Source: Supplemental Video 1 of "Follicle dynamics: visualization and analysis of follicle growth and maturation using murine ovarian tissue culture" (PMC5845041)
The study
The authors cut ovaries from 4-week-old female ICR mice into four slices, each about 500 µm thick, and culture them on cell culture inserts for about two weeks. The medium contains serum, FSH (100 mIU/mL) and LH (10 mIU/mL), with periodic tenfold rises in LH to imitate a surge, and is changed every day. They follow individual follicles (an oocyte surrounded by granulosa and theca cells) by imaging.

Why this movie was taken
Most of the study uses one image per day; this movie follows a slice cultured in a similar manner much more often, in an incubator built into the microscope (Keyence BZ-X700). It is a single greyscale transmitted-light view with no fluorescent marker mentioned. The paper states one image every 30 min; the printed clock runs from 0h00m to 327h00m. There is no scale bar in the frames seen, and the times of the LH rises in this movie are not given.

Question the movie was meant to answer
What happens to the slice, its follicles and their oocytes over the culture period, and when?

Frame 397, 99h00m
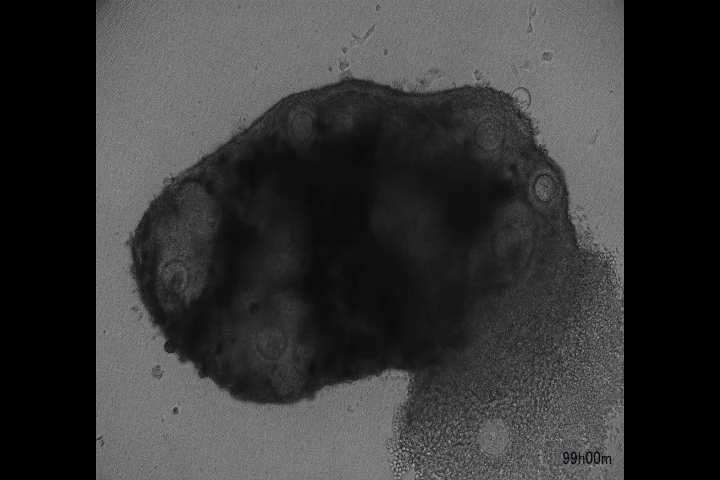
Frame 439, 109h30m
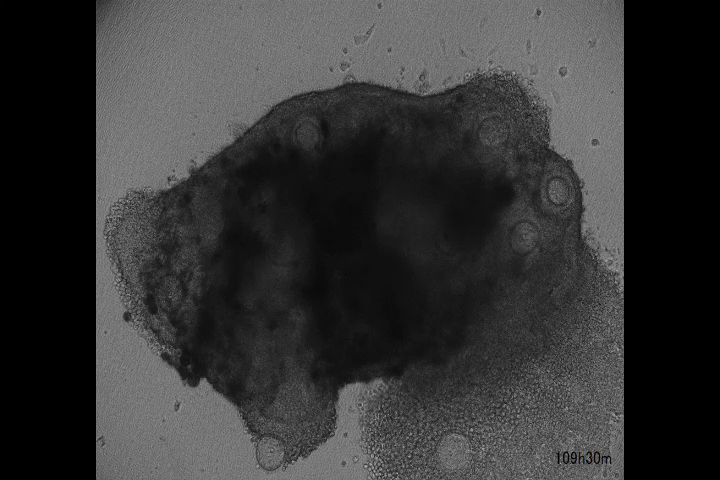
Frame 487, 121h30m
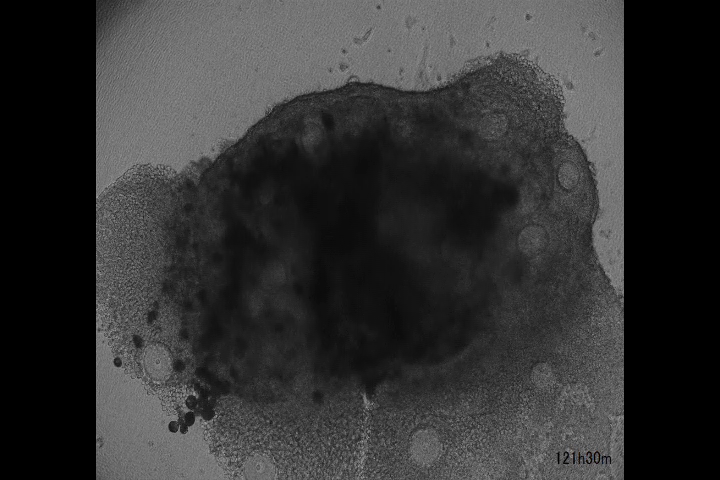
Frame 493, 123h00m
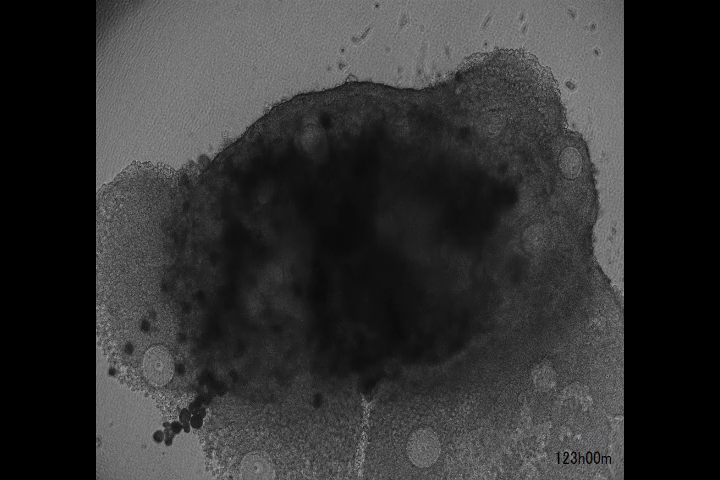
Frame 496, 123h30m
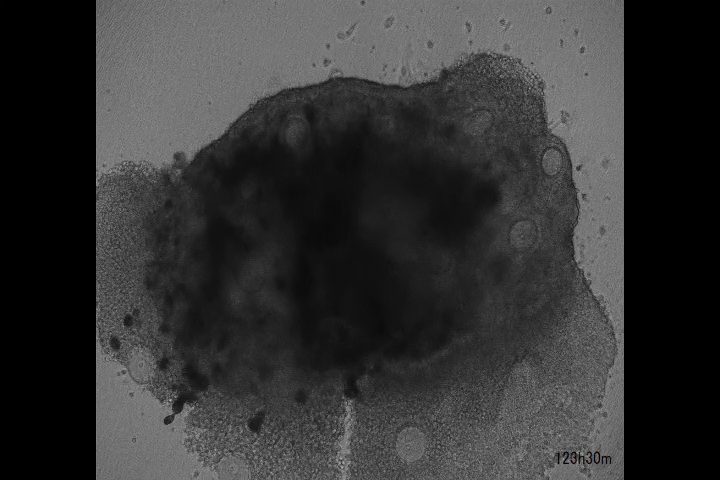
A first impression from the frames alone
Granulosa cells flow out many hours before the oocyte leaves. Seen: the upper-corner follicle already has a lobe of spilled granulosa by 109h30m, but its oocyte is not in the spill until about 134 h. The far-margin follicle spills from about 104 h and its oocyte emerges at 117-119 h. In the largest follicle, cells spill from about 78 h and the oocyte is out by 93-99 h. Known: in normal ovulation the oocyte leaves with its cumulus soon after rupture. Inference: the oocyte may stay tethered to inner granulosa or be too large for the opening, so wall opening and oocyte exit could be separately controlled steps.

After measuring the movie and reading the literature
Follicle cells can spill hours before the egg
In one cultured slice of mouse ovary, three of the five follicles examined lost supporting cells for about 14 to 37 hours before the egg crossed out within about an hour, while the other two showed a delay of five hours or less.

What cannot be tested comes first. The movie has no marker and no treatment, so whether wall opening and egg exit are separately controlled, or the egg is tethered, stays open. The one cause that could be checked, depth of the egg when spilling starts, came out unsupported.

In ovulation the egg leaves with its cumulus soon after the follicle opens. Here three of the five follicles examined lose cells many hours before the egg. In the largest, loose cells appear at 75h30-77h and the egg crosses at 90h30-91h30. In the left one spilling starts near 103h30 and the egg crosses at 117h30-118h30. At the corner, loose cells are visible by 96-102 h and the egg crosses at 132h30-133h30, having hardly moved for about 33 h up to 123 h. Two follicles speak against a rule: in the lower-left one the egg is out 4-5 h after the first cells, and in the small far-right one the egg reaches the apex before opening. Later exits were not measured.

The exit is abrupt in the largest and corner follicles, with single steps of 40.8 and 37.5 px in an hour against 0-12 px per image otherwise. For the left one a similar step is seen by eye only; the fit was weak. The lower-left egg moved in several steps of up to 23.5 px. The main stage moves do not coincide with the exits.

A gradually opening wall, passable first to single cells, fits the order, and the corner egg is oblong before crossing. But no gap is seen, and the corner has the longest lag although its egg is no deeper than the left or lower-left one. Tethering is possible at the corner; in the largest follicle the egg moved faster than its surroundings during early spill. At the corner the early cells may be theca or surface cells, as a sharp boundary divides them from the inner tissue; without it the count is two of four.

The source paper prints stills with the lobe out and the egg inside and warns of premature extrusion from sliced follicles, but gives no lag. The order, the still egg and the fast exit are published for isolated follicles, with cells ahead by about 20 minutes; escape of unstiffened mural granulosa is published too. Only the length of the lag, in one abnormal slice, is left as new.

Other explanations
1. Tethering to inner granulosa. For: corner oocyte nearly still for about 33 h while cells farther out moved outward. Against: in the largest follicle the oocyte moved about 1.9 px per image in early spill and its ring 1.1. About 0.2.
2. Early corner cells are theca, surface or a neighbour's, so its lag is shorter. For: sharp boundary between lobe and inner tissue, crossed by the oocyte; layered tissue outside the oocyte beforehand. Against: outward motion is graded from near the oocyte. About 0.35 for the corner. In the largest follicle the first few loose cells could also be surface cells, but the bulk spill precedes exit by hours. Without the corner the count is 2 of 4.
3. Wall opening and oocyte exit separately controlled (first reader). Needs inhibitors; no test possible. About 0.1.
4. Out-of-plane movement makes exit look sudden. The oocyte brightens on crossing, so depth or overlying tissue changes too; this may add to the lateral step.
5. Stage or medium disturbance. The main repositionings are not at exits; the LH times of this movie are unknown, so a hormone effect is untested.

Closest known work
Nearest: PMC11567896 (opened), live imaging of isolated mouse follicles. Same: fluid, then cumulus cells, then egg; oocyte largely stationary until a fast final movement; gap widening suggested; earlier report in living rats cited. Differs: cells precede the egg by 20.5 +/- 13.2 min, and they are cumulus in matrix in hCG-stimulated antral follicles.
PMC11434234 (passages opened): mural granulosa stiffens after LH/hCG and stays in; it escapes on puncture before hCG or after VCL+TLN1 knockdown; the COC deforms in a narrow site. Differs: cells protrude during COC expulsion and flow after it, not long before.
PMC5845041 (source, opened): same system, no lag analysis.
PMC11274170 (passages) and PMC7755606 (passages): no cell-to-egg lag in the passages seen.
Left as new: only the length of the lag, 14-37 h in 3 of 5 follicles of one abnormal slice.

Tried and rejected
Oocyte depth at first spill as the cause of the lag: not supported (rho 0.3, p 0.62, n=5; exit path rho 0.6, p 0.4, n=4), so the earlier statement that distance sets the lag is withdrawn. A lag in every follicle: rejected by 2 of 5. Template tracking lost the oocyte in the largest, left and lower-left follicles; replaced by gridded images and ellipse fitting, of which the left fit is unreliable. Displacement mapping late in the largest follicle was poor (67% valid) and not used. Duplicate frames or stage moves as the cause of steps: rejected. Corner spill area includes bulging and a clear bleb, and its slow rise gives no clean onset. Eight searches found no paper on a day-long lag in openly licensed titles and abstracts.

